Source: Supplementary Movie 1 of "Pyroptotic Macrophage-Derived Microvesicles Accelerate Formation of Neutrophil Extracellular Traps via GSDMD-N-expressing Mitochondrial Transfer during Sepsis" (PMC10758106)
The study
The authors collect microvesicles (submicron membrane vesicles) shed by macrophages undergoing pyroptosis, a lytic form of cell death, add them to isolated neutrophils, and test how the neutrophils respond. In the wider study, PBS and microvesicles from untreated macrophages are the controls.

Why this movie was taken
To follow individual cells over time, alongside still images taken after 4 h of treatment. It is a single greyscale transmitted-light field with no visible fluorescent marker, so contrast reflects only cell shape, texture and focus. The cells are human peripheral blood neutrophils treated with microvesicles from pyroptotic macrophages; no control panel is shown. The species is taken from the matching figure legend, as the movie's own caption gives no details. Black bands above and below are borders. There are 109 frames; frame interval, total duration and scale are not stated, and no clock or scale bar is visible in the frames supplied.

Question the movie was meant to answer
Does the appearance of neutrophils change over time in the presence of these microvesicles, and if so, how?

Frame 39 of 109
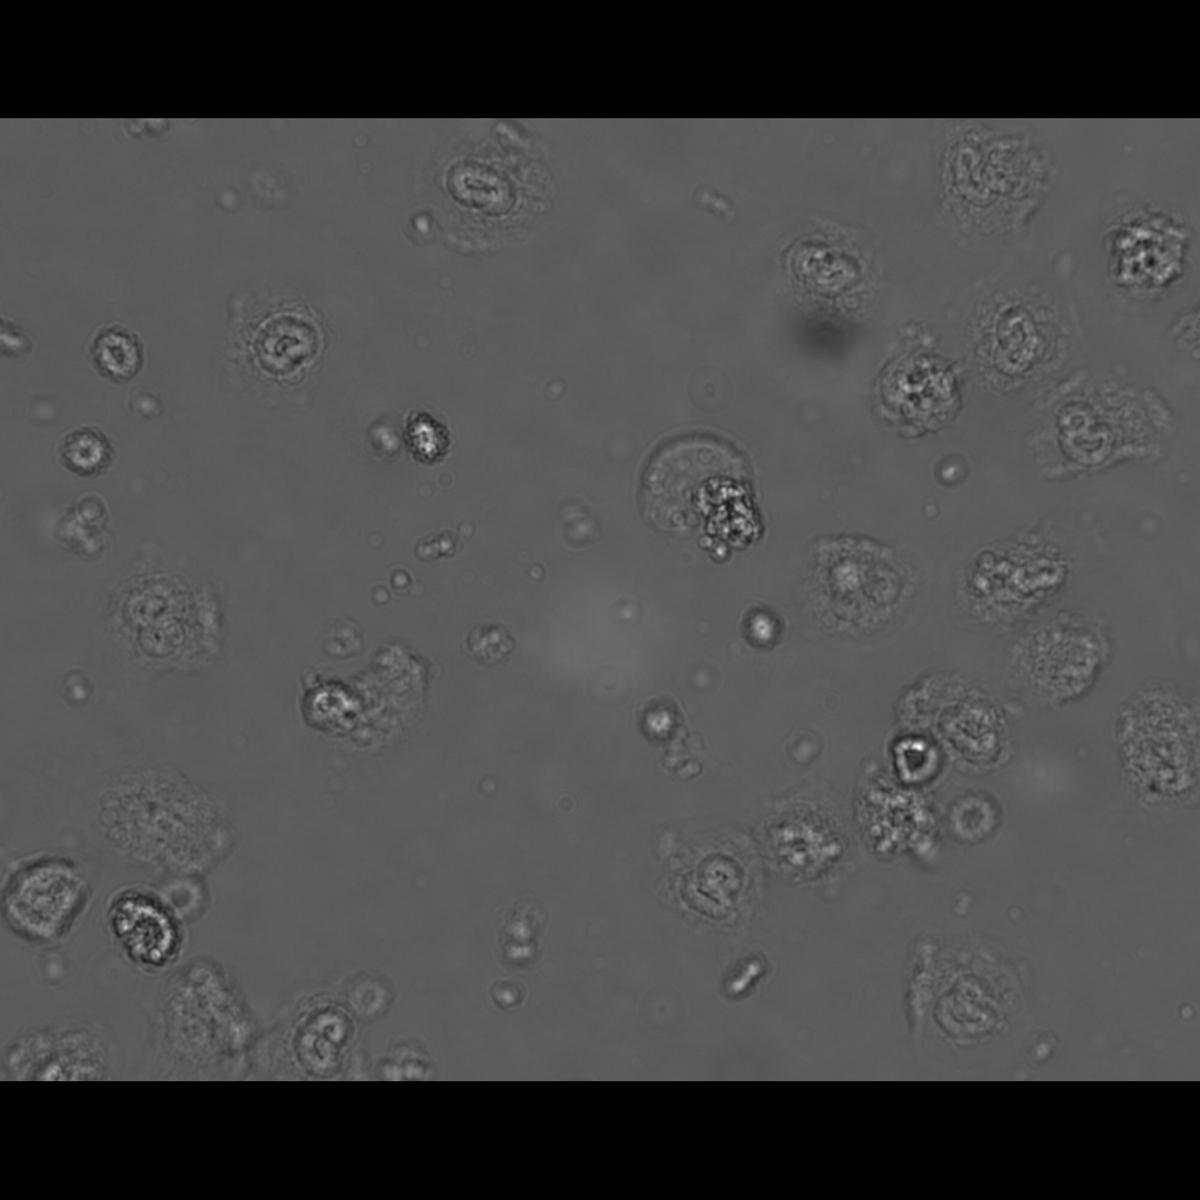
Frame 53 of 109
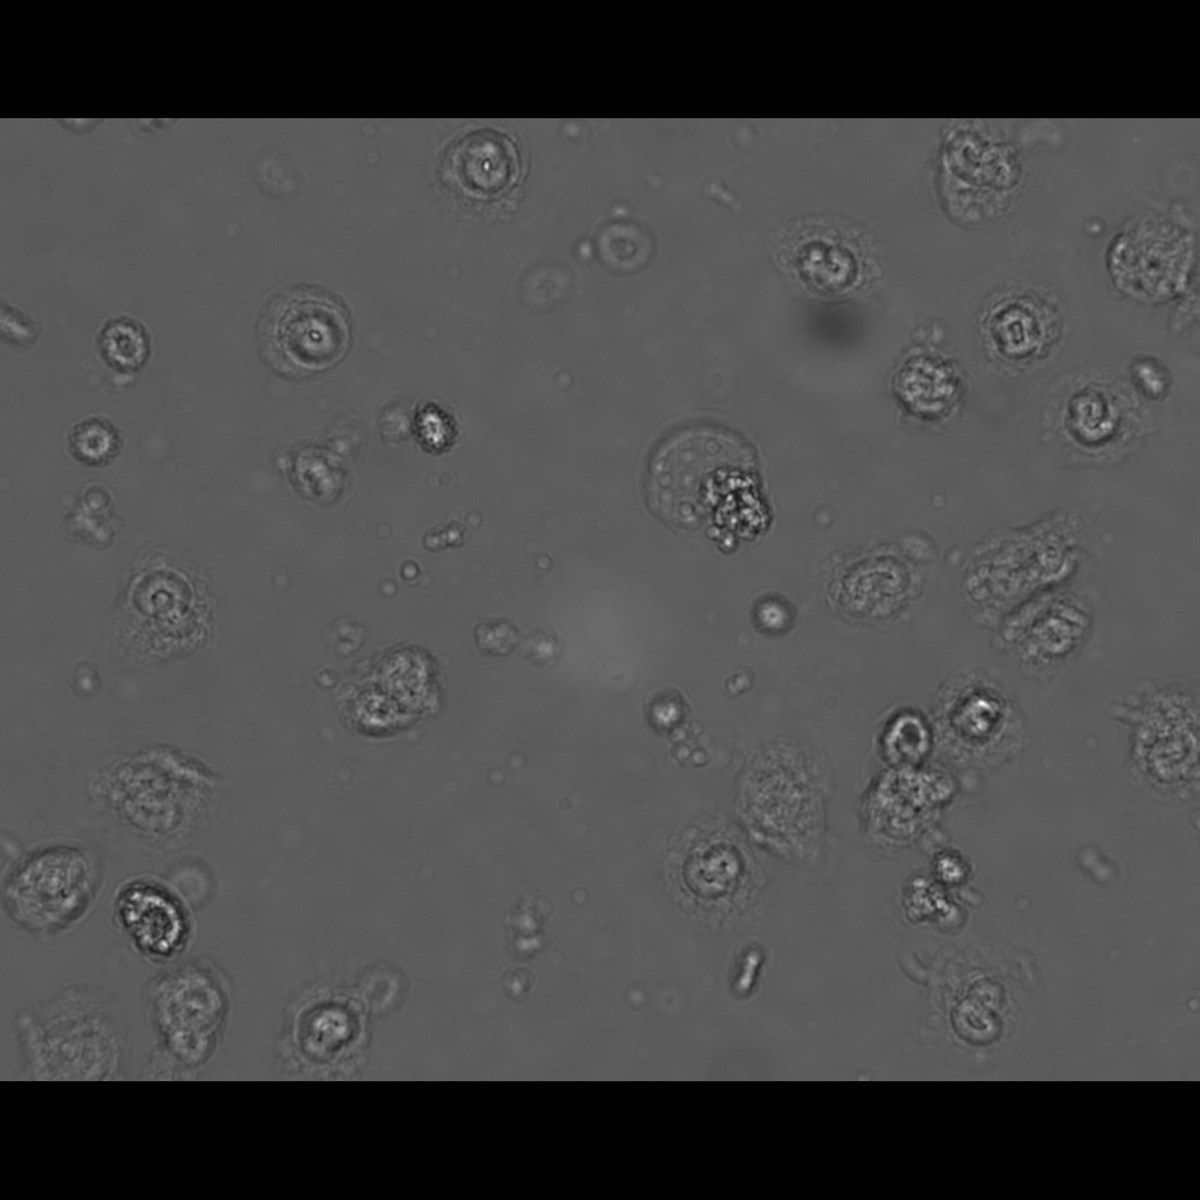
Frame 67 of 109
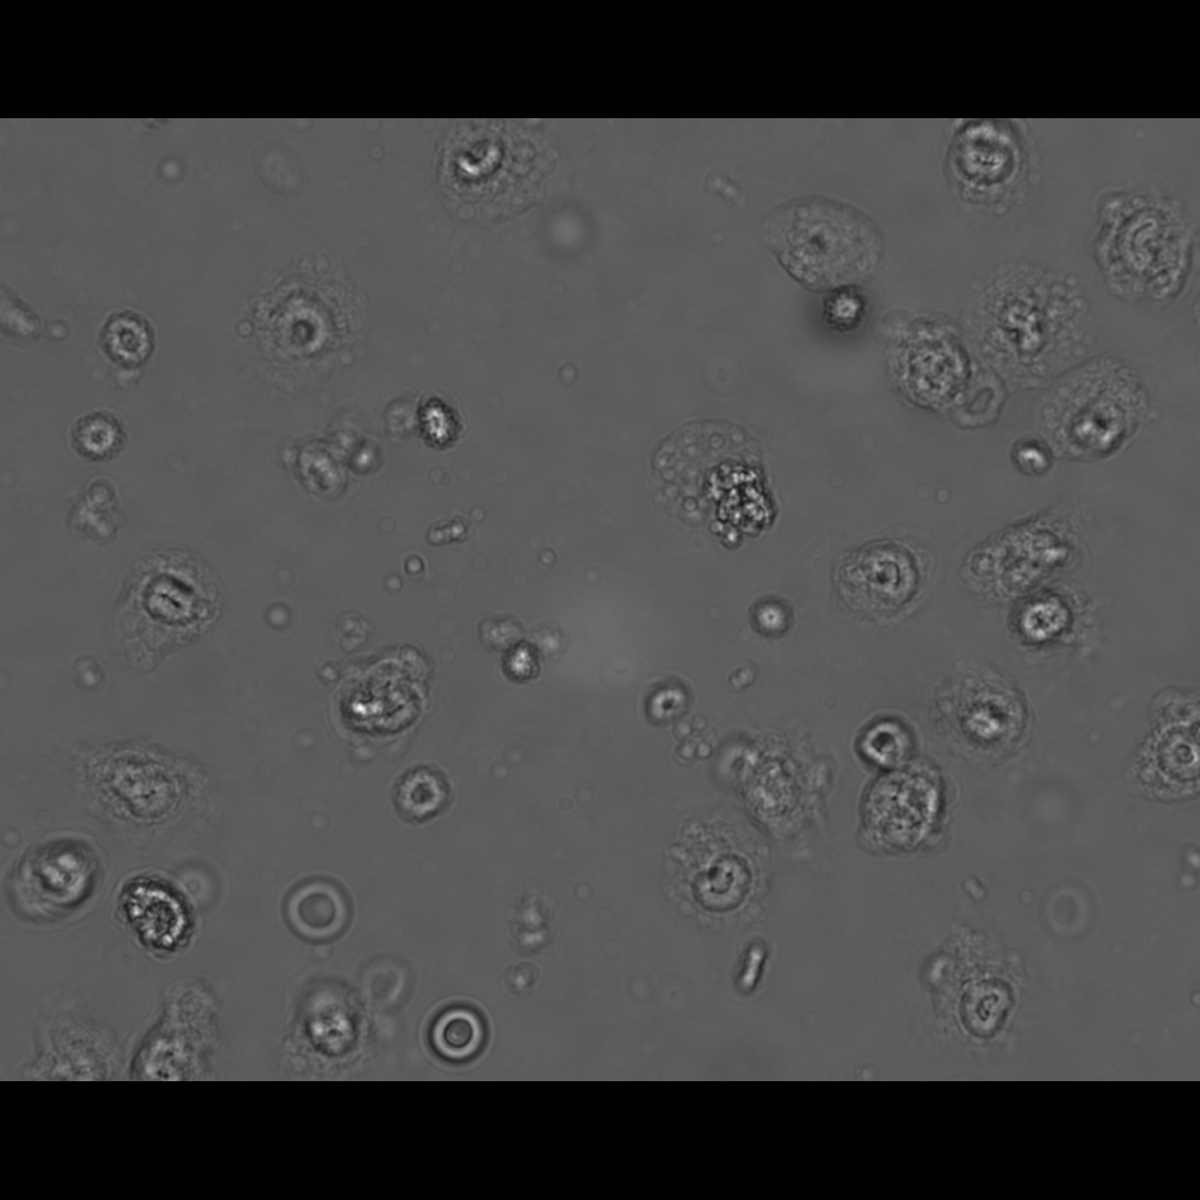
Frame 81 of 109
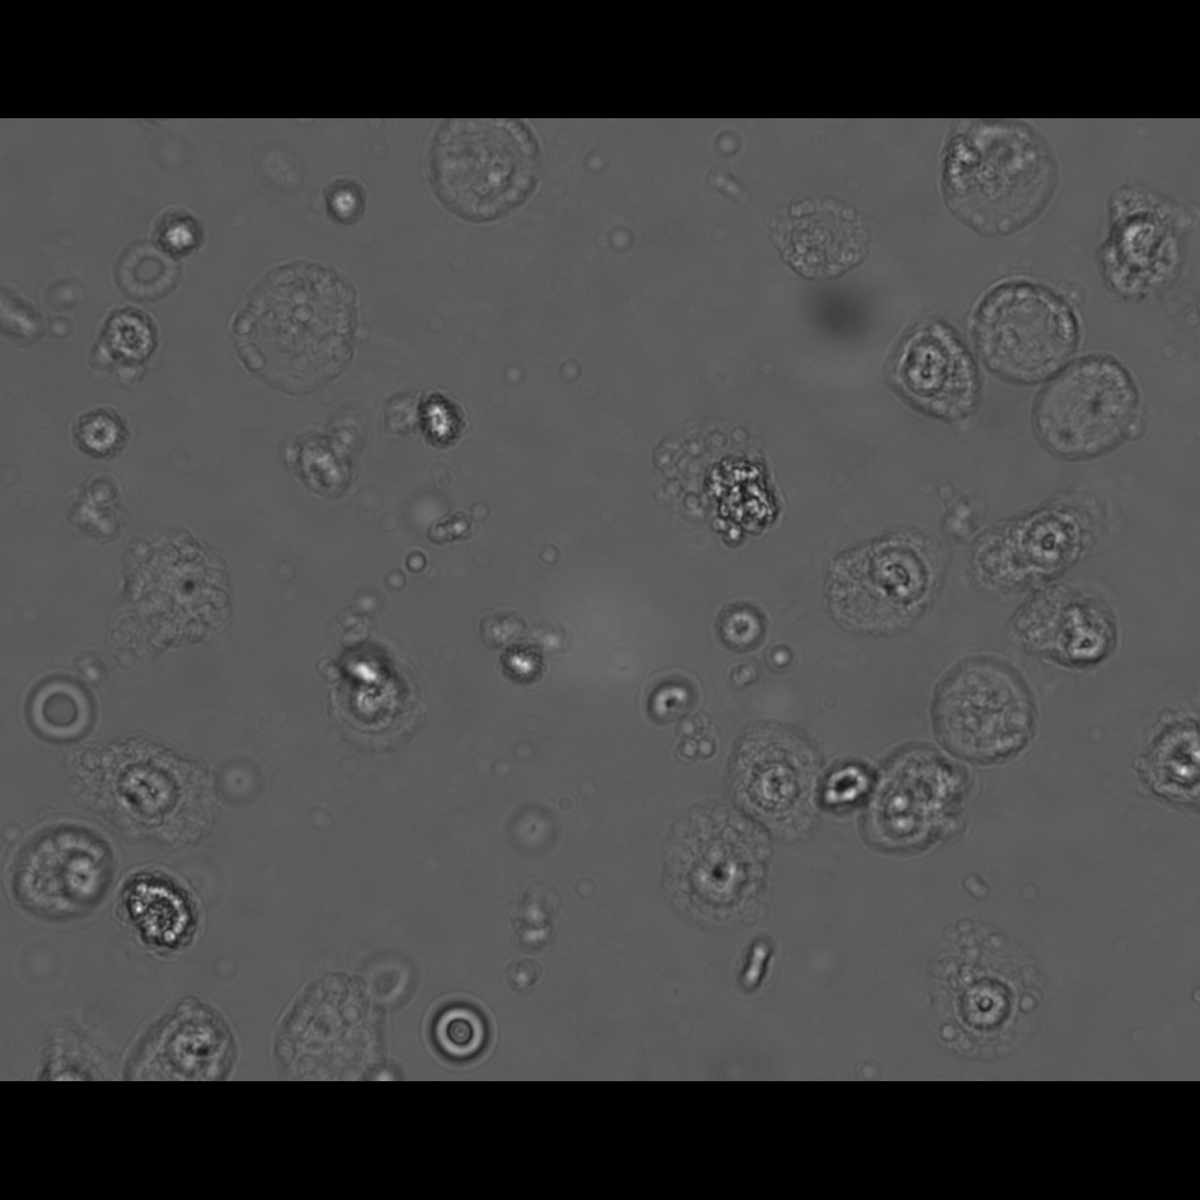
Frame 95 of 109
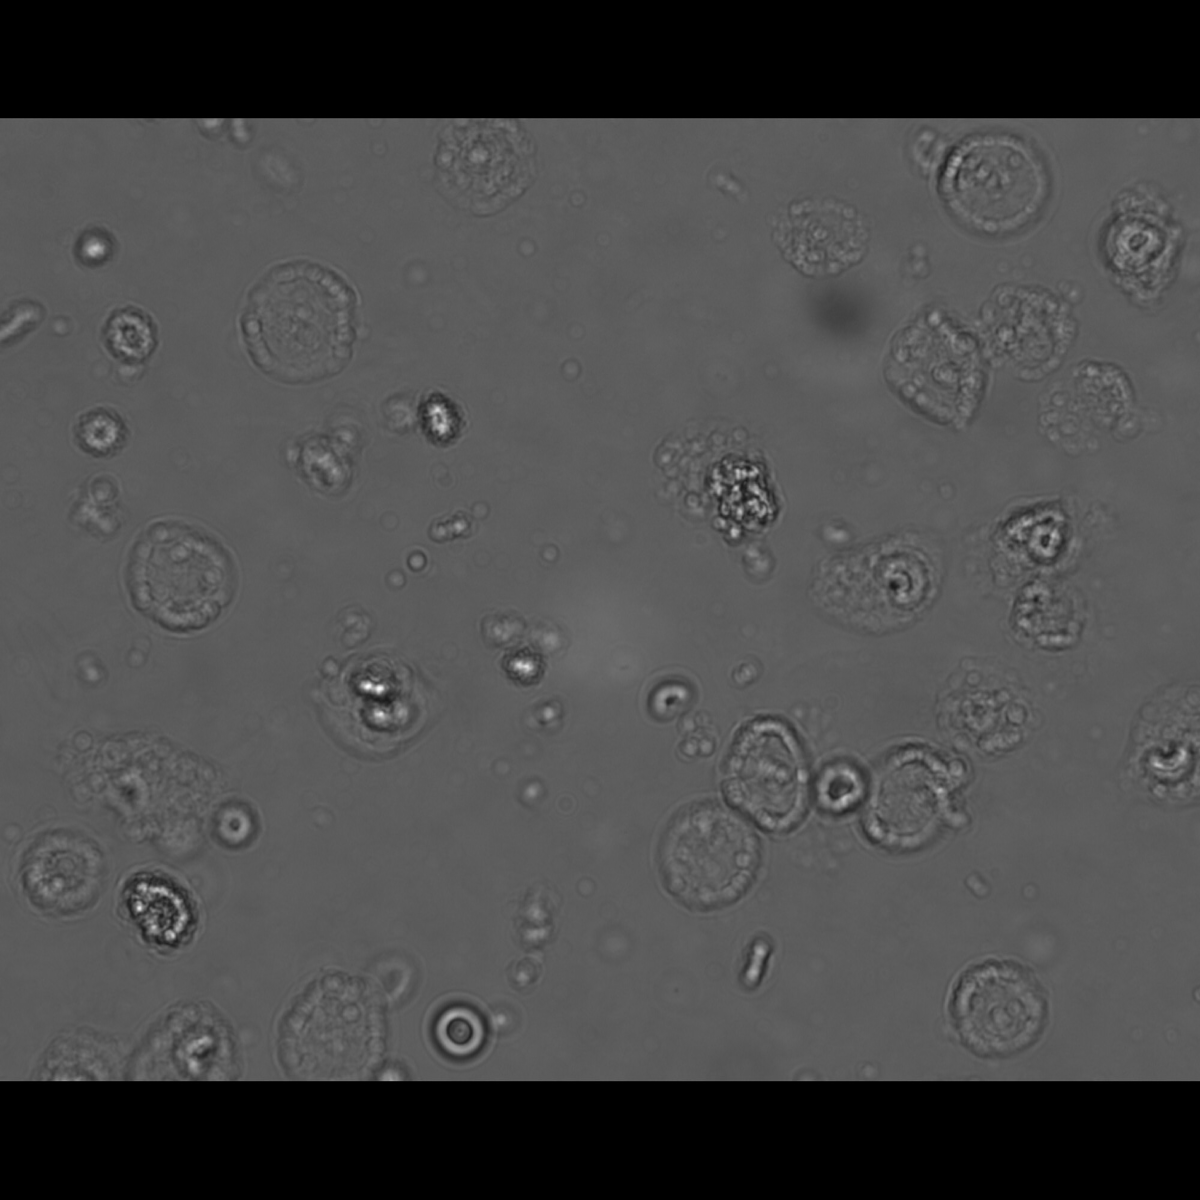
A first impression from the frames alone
Ring-shaped vesicles form before cell rounding and rim failure, and may be vesiculated internal membrane rather than only shed microvesicles. Seen: in the dome, rings appear inside a cell whose smooth rim is still intact, well before failure at frames 58–59. In other cells they stud the skirt first, then line the round rim as beads. Known: ordered NET formation described in PMC7502743 includes early membrane vesicle shedding. Inference: rings inside an intact outline are hard to explain as outward shedding alone, so organelle vesiculation or vacuolation is a candidate. If the vesicles are released at rupture, pyroptotic macrophage vesicles could trigger neutrophils to release a second generation of vesicles, a possible relay.

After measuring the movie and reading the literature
Bubble-like rings appear before dying neutrophils burst
In one movie of neutrophils given vesicles from dying macrophages, bubble-like rings were visible before the outer edge failed in 11 of 12 cells whose edge failed on screen, and rings stayed with the remains in all 12; whether they lie inside the cell or stick to its surface cannot be told.

What cannot be tested comes first: this is one unlabelled focal plane with no control movie, so neither the depth of the rings nor their dependence on the macrophage vesicles can be settled.

The rings themselves are real. In the dome they are visible from about frames 24-28 and clear by frame 44, under a continuous outline. The rim loses more than half its contrast between frames 56 and 60, while the mean contrast of six rings is unchanged and their positions hold to about a pixel. The first reader's timing of failure is right.

I then followed 23 cells by eye. Rings studded the flat skirt before rounding clearly in 10, as fine grains in 2, and not clearly in 11. The dome is among the last group, since it was already round. The rim failed on screen in 12 cells: rings or beads were visible beforehand in 11 and remained afterwards in all 12. Automated counting could not confirm this. One detector failed its positive control, and another rose clearly in cell A, weakly in B and not in the dome.

Where the rings lie is open. In cell A the bead band sits at about 0.6-0.9 of the rim radius and one skirt ring appears to move inwards 24 px, with a weak match at one frame; two other rings there end within 7 px of their start. Against an internal position, dome rings are immobile and unaffected by rupture, and some rings lie outside cells. Neutrophils can leave membrane behind when they round up. A mixed population fits best; I give at least some internal rings 55%, and ER origin 25%.

The relay idea gains no support: rings stay with the remains, and no transfer is seen. NETosis spread between neutrophils is known and was attributed to DNA and protein factors.

The source says only 'swelled and ruptured', but its Fig. 2B appears to show cell A with skirt rings at 2 h and a beaded rim at 2.5 h. Figs 1 and 3-5 add no membrane or ER label. The added vesicles are mostly below about 500 nm, smaller than the rings' inferred size.

The nearest opened paper reports microvesicle shedding during nuclear loss in label-free imaging of human neutrophils; shedding as the first visible NETosis event is also known. What is left is a new stimulus and a retained bead-lined ghost, unless the unavailable papers already show it. Confocal stacks with plasma-membrane and ER labels, beside control cells, would decide.

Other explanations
1. Plasma-membrane blebs or shed microvesicles only, above or below the cell (about 35-40%). For: microvesicle shedding is an early NETosis event; some rings lie outside outlines; dome rings are immobile and unchanged by rupture. Against: in A and similar ghosts a smooth outline runs outside the beads. Not excluded.
2. Membrane left on the substrate on retraction, forming vesicles (part of rival 1). For: rings occupy the former skirt, and neutrophils leave membrane behind while rounding up. Against: one ring in A appears to move inwards.
3. Added macrophage microvesicles stuck to or taken up by cells (5-8%). For: added in the assay; Fig. 1E shows uptake as puncta. Against: Fig. 1A shows most below about 500 nm, whereas rings are about 15 px across in the dome, roughly an eighth of a ghost, so probably 1.5-2 micrometres (scale inferred). Swelling or fusion is not excluded.
4. Nuclear-envelope vesicles. Budding is described. Against as sole source: skirt rings in A and LR appear while the nucleus is compact. About 5%.
5. Focus or diffraction artefact. Apparent ring size depends on focus, but dome rings track over 49 frames with scores mostly above 0.9. Below 3%.
6. Relay through vesicles released at rupture: no support. Rings remain at 12 of 12 ruptured cells; partial loss was not counted and no transfer is seen.

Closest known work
Nearest opened: PMC11384698: label-free live imaging of A23187-treated human neutrophils, with loss of lobulated nuclei and chromatin expansion accompanied by plasma-membrane microvesicle shedding. Same: cell type, label-free method, vesicles during nuclear loss. Differs: stimulus; no bead-lined ghost in the passages read.
PMC7502743 (opened): microvesicle shedding is the first DIC-visible event and the order is fixed. Differs: ionomycin, LPS or Candida.
PMC6138659 (opened): chromatin swelling rounds and ruptures the cell; adherent cells leave membrane behind. No ring vesicles in the passages read.
PMC10980821 (opened): NETotic cells trigger NETosis in naive cells, attributed to DNA and protein factors.
PMC5423591 (opened): live NETosis; no rings in passages read.
Not available: PMC7132277, whose title states endomembrane disassembly in NETosis and which I recall reporting ER vesiculation (a lead, unverified); PMC8499668.
Abstract openings only: PMC10897202, PMC11938384.
Left as new: the stimulus, and rings retained as a bead-lined shell after rim failure (12 of 12 cells). This may be in the two papers I could not open.

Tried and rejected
Ring-template detector: failed its positive control (0-5 per cell), not used. LoG counts: rise clearly in A, weakly in B, not in the dome; fire on nuclei, support only. Radial profile: outline fit poor for UR and LR, so only A is cited. Ring size: fits shallow in A and LR; only the dome value is firm. Tracking: C beads unreliable through rupture (0.57-0.81); of three A rings only one clearly moves inwards. Rejected: bulk release of rings at rupture (rings remain in 12 of 12). Rejected: dome as evidence for rings before rounding. Rejected: every cell shows skirt rings first (clear in 10 of 23).

